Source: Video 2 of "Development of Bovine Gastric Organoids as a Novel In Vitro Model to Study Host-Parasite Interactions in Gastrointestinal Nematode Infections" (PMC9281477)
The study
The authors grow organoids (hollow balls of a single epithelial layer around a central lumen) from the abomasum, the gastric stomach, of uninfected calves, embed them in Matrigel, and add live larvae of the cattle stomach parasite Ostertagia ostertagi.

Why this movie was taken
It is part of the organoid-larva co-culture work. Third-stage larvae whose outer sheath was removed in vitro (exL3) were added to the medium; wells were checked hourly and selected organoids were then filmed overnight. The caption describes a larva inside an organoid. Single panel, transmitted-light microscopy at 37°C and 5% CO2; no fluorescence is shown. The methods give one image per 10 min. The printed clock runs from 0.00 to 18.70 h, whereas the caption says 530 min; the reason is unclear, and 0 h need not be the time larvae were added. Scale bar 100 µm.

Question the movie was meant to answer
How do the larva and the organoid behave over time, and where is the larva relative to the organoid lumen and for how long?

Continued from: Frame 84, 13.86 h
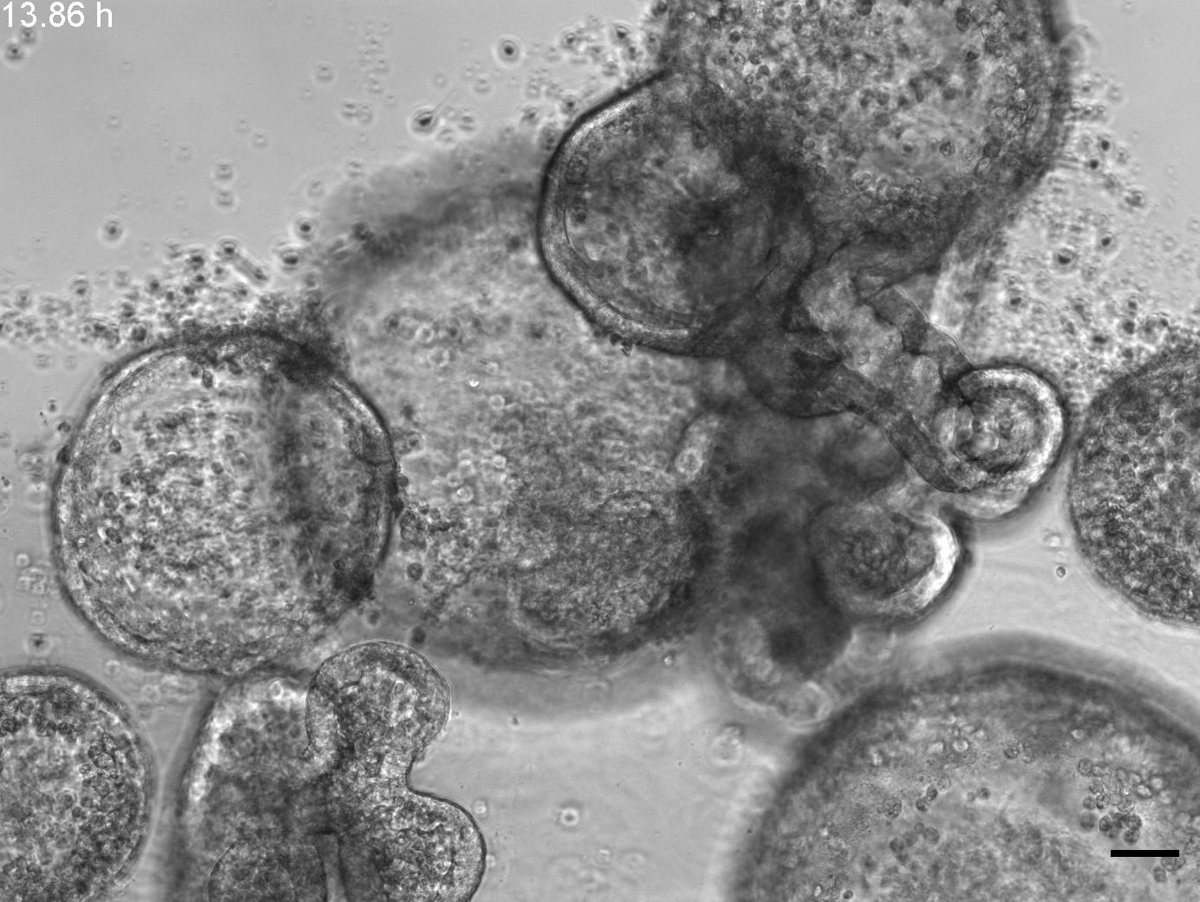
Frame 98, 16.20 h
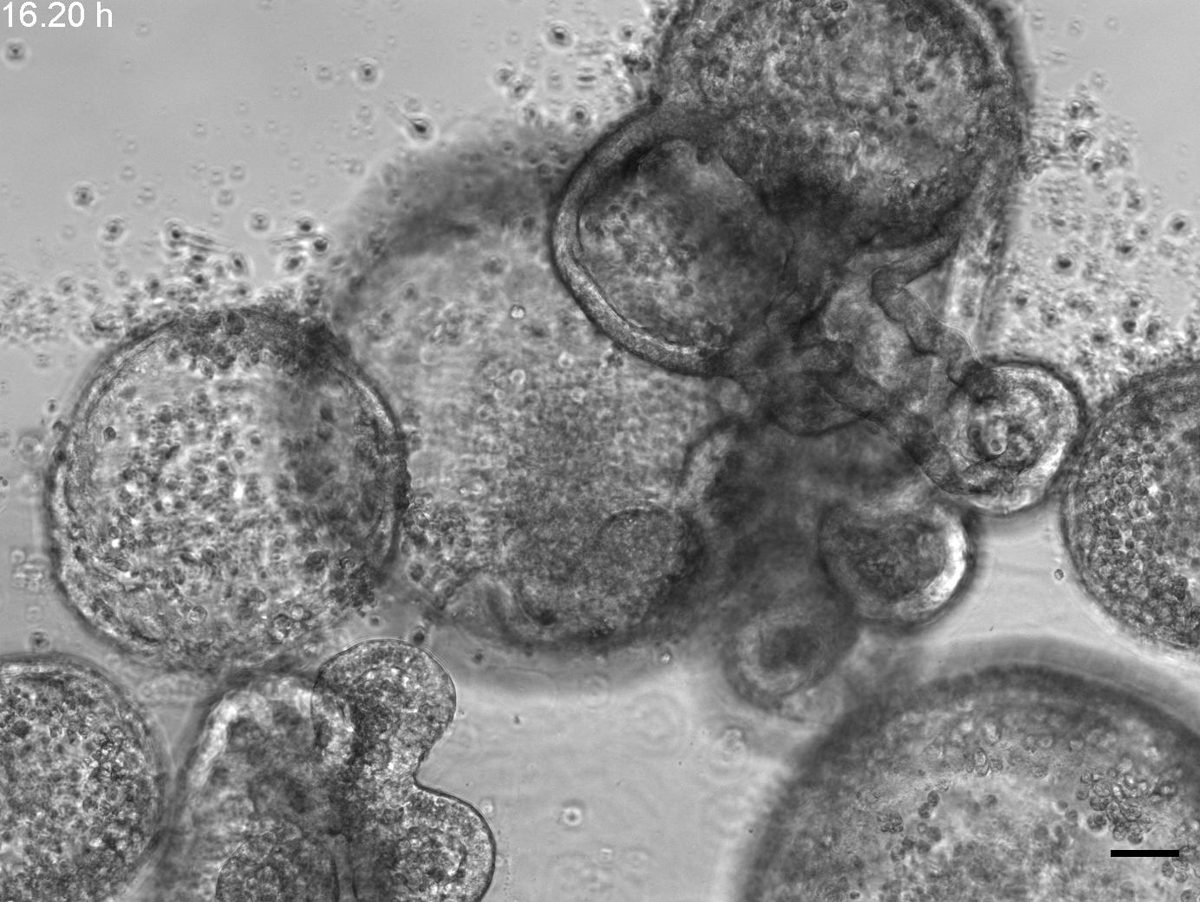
The left-hand cyst keeps filling through another round of deflation around it, so its epithelium still holds pressure more than seven hours after the worms left. It gains about 17% in volume, with a closed wall and no new plume, which further supports a resealed exit site.

The upper cyst and its dark neighbour shrink together by 14.20 h. The upper one regains width by 15.03 h, then loses it again by 15.36 h, while the neighbour mainly thickens its wall, as recoiling epithelial cells should. Their coupling is therefore partial, more like mechanical attachment than freely shared fluid. The central cyst grows until 15.03 h and vents by 15.36 h, its seventh such loss, with only partial refilling since. No clear worm is visible in any of them.

The bunched lowest bud rounds into a ring with a dark core, so its collapsed tissue has probably reorganised around a lumen, although focus contributes. The right bud stays displaced while the upper cyst shrinks, which weakens my suggestion that growth there pushed it.

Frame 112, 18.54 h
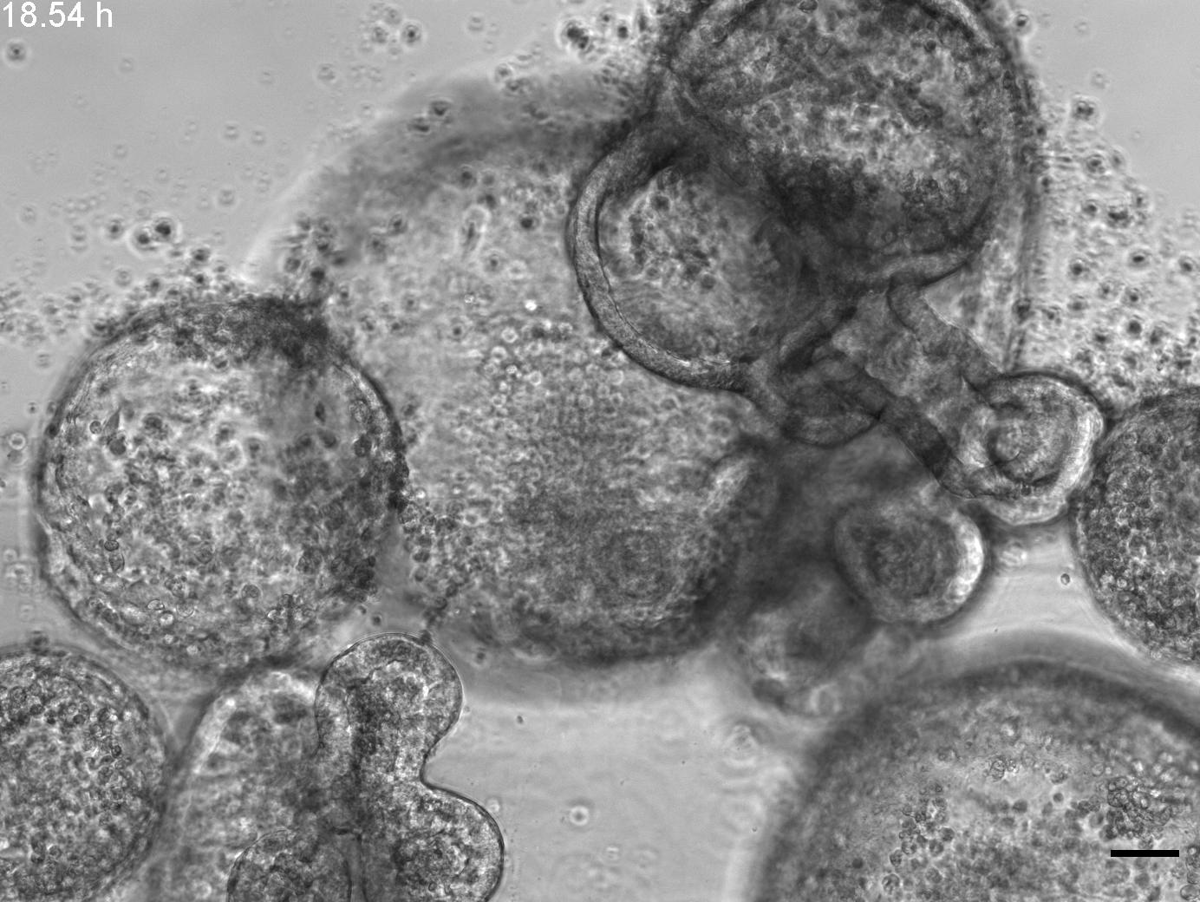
The left-hand cyst still holds and adds fluid near the end of the recording, about ten hours after its worms left. Its epithelium gains only about 6% in volume and nearly levels off, so filling has slowed, perhaps because tension now resists further stretch or secretion has fallen. It stays smooth and closed and releases no new plume, so the old exit site has very probably resealed, though exactly how remains unseen.

The central cyst refills without venting. Its far rim moves out by 70 to 100 µm and the fold of slack wall on its lower side smooths away, as expected when secretion draws collapsed epithelium taut.

The upper cyst and its dark neighbour deflate together between 16.53 and 17.03 h, both with thickened walls, then slowly refill. This repeated pairing makes coincidence unlikely, but does not separate shared fluid from mechanical coupling.

The right bud shifts outward and its banded strand straightens, consistent with stretched epithelium. The lowest bud's ring has faded, so my suggestion of a re-formed lumen there is now less secure. No clear worm is visible.

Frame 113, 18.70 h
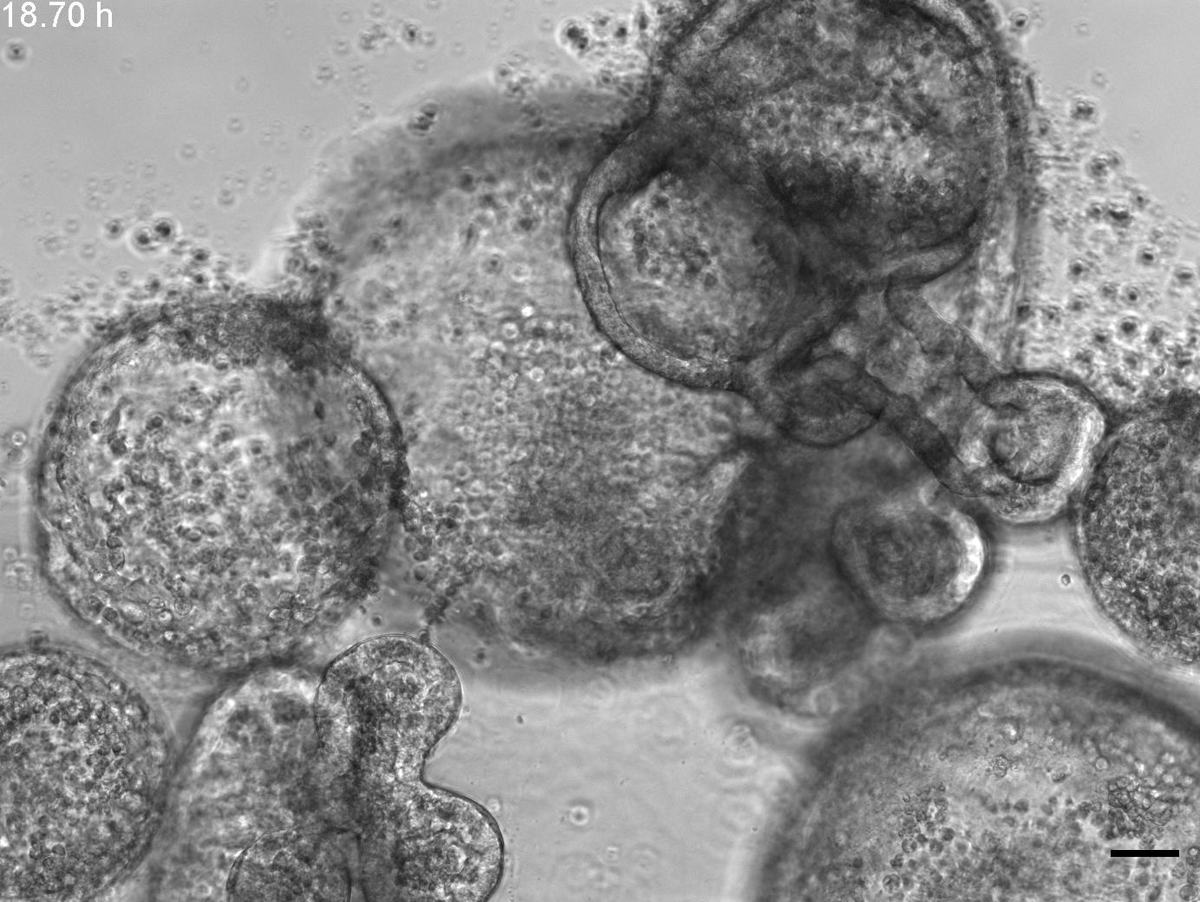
The system ends without another sudden event. In the last ten minutes the central cyst's far rim moves by only about 10 µm, a wobble no larger than those just before it, so this is not a venting. Its epithelium has now filled for more than three hours since the last loss near 15.4 h, as long as any earlier interval, and remains stretched. No new plume or clear worm is visible.

The left-hand cyst keeps its volume and smooth, closed wall, so its barrier still holds ten hours after the worms left. The upper cyst and its dark neighbour barely change. The recording ends with secreting epithelium, but the escaped larvae's fate and their route of entry remain unseen.

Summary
Gastric epithelial cells secrete fluid into a sealed lumen, so organoid size reflects the balance between secretion and leakage. At 0.00 h one larva already lay coiled within the left-hand cyst, and two more moved outside. The cyst swelled by over a third, then lost half its volume between 1.50 and 1.67 h, releasing a plume of cells and debris. The outside larvae disappeared by then and the lumen filled with more coils, so at least one probably entered. The cyst then alternately refilled and leaked without freeing its worms. At 8.52 h a worm passed out through the flank facing the central cyst, and by 8.68 h no clear worm remained. The emptied epithelium rounded up by 9.85 h, then thinned and expanded smoothly to about 1.8 times its starting volume at 18.70 h, with a closed wall. Its exit site had very probably resealed, although repair was not resolved. Neighbouring cysts also swelled slowly and deflated suddenly without visible worms inside, but they shared the larvae's medium. The occupied cyst stopped leaking once its worms left, even when stretched beyond the size at which it first burst, so the worms probably contributed to its leaks.

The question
The movie answers partly. It shows residence and departure clearly: larval coils are inside the cyst outline from 0.00 h, follow its inner wall as paired rings at 3.34 h, begin leaving at 8.52 h and are absent at 8.68 h. The stay therefore lasted at least 8.35 h of recording. Containment through many postures and repeated changes in cyst shape makes a luminal position very likely, but single-plane images cannot prove it. The first larva's entry was not filmed and any later entry was not resolved, so total duration and route are unknown. Larvae of a related sheep nematode burrow through organoid epithelium into the lumen [PMC8456012]. The caption's 530 min (8.83 h) lies close to departure and may describe the stay, but that is a guess. The organoid survived and refilled afterward.

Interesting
First, the central cyst lost volume abruptly seven times (near 1.0, 3.5, 4.7, 7.5, 9.8, 13.0 and 15.3 h), with slow refilling between most of them. Secretion may raise tension until junctions open, much as *Hydra* spheroids inflate and rupture [PMC8664257]. In the study's other films, unexposed organoids grow slowly without such losses, and live larvae or unheated larval products make organoids swell, but heated products do not. Heat-sensitive larval secretions may thus drive the filling. I am confident of the cycles, less of the cause. Filming large organoids with and without larval products, using luminal dextran, labelled junctions and secretion blockers, would test it.

Second, the formerly occupied cyst rounded up within about an hour of worm exit and held its fluid for ten hours. Rapid epithelial closure is probable, but the wound was never resolved. Membrane and actin reporters in three dimensions, plus a dextran leak assay, would show how it seals.

Third, one continuous body could be followed in the cyst before the burst, but afterward the coils were denser and the outside larvae were gone. An incoming larva may have caused the rupture, or used it. I am moderately sure of more than one worm, because coils overlap and wall thickening adds darkness. Body length cannot settle the number: by the printed scale even a lone worm spans about 1.3 to 1.5 mm. Differently labelled larvae imaged in three dimensions would settle the order of events.

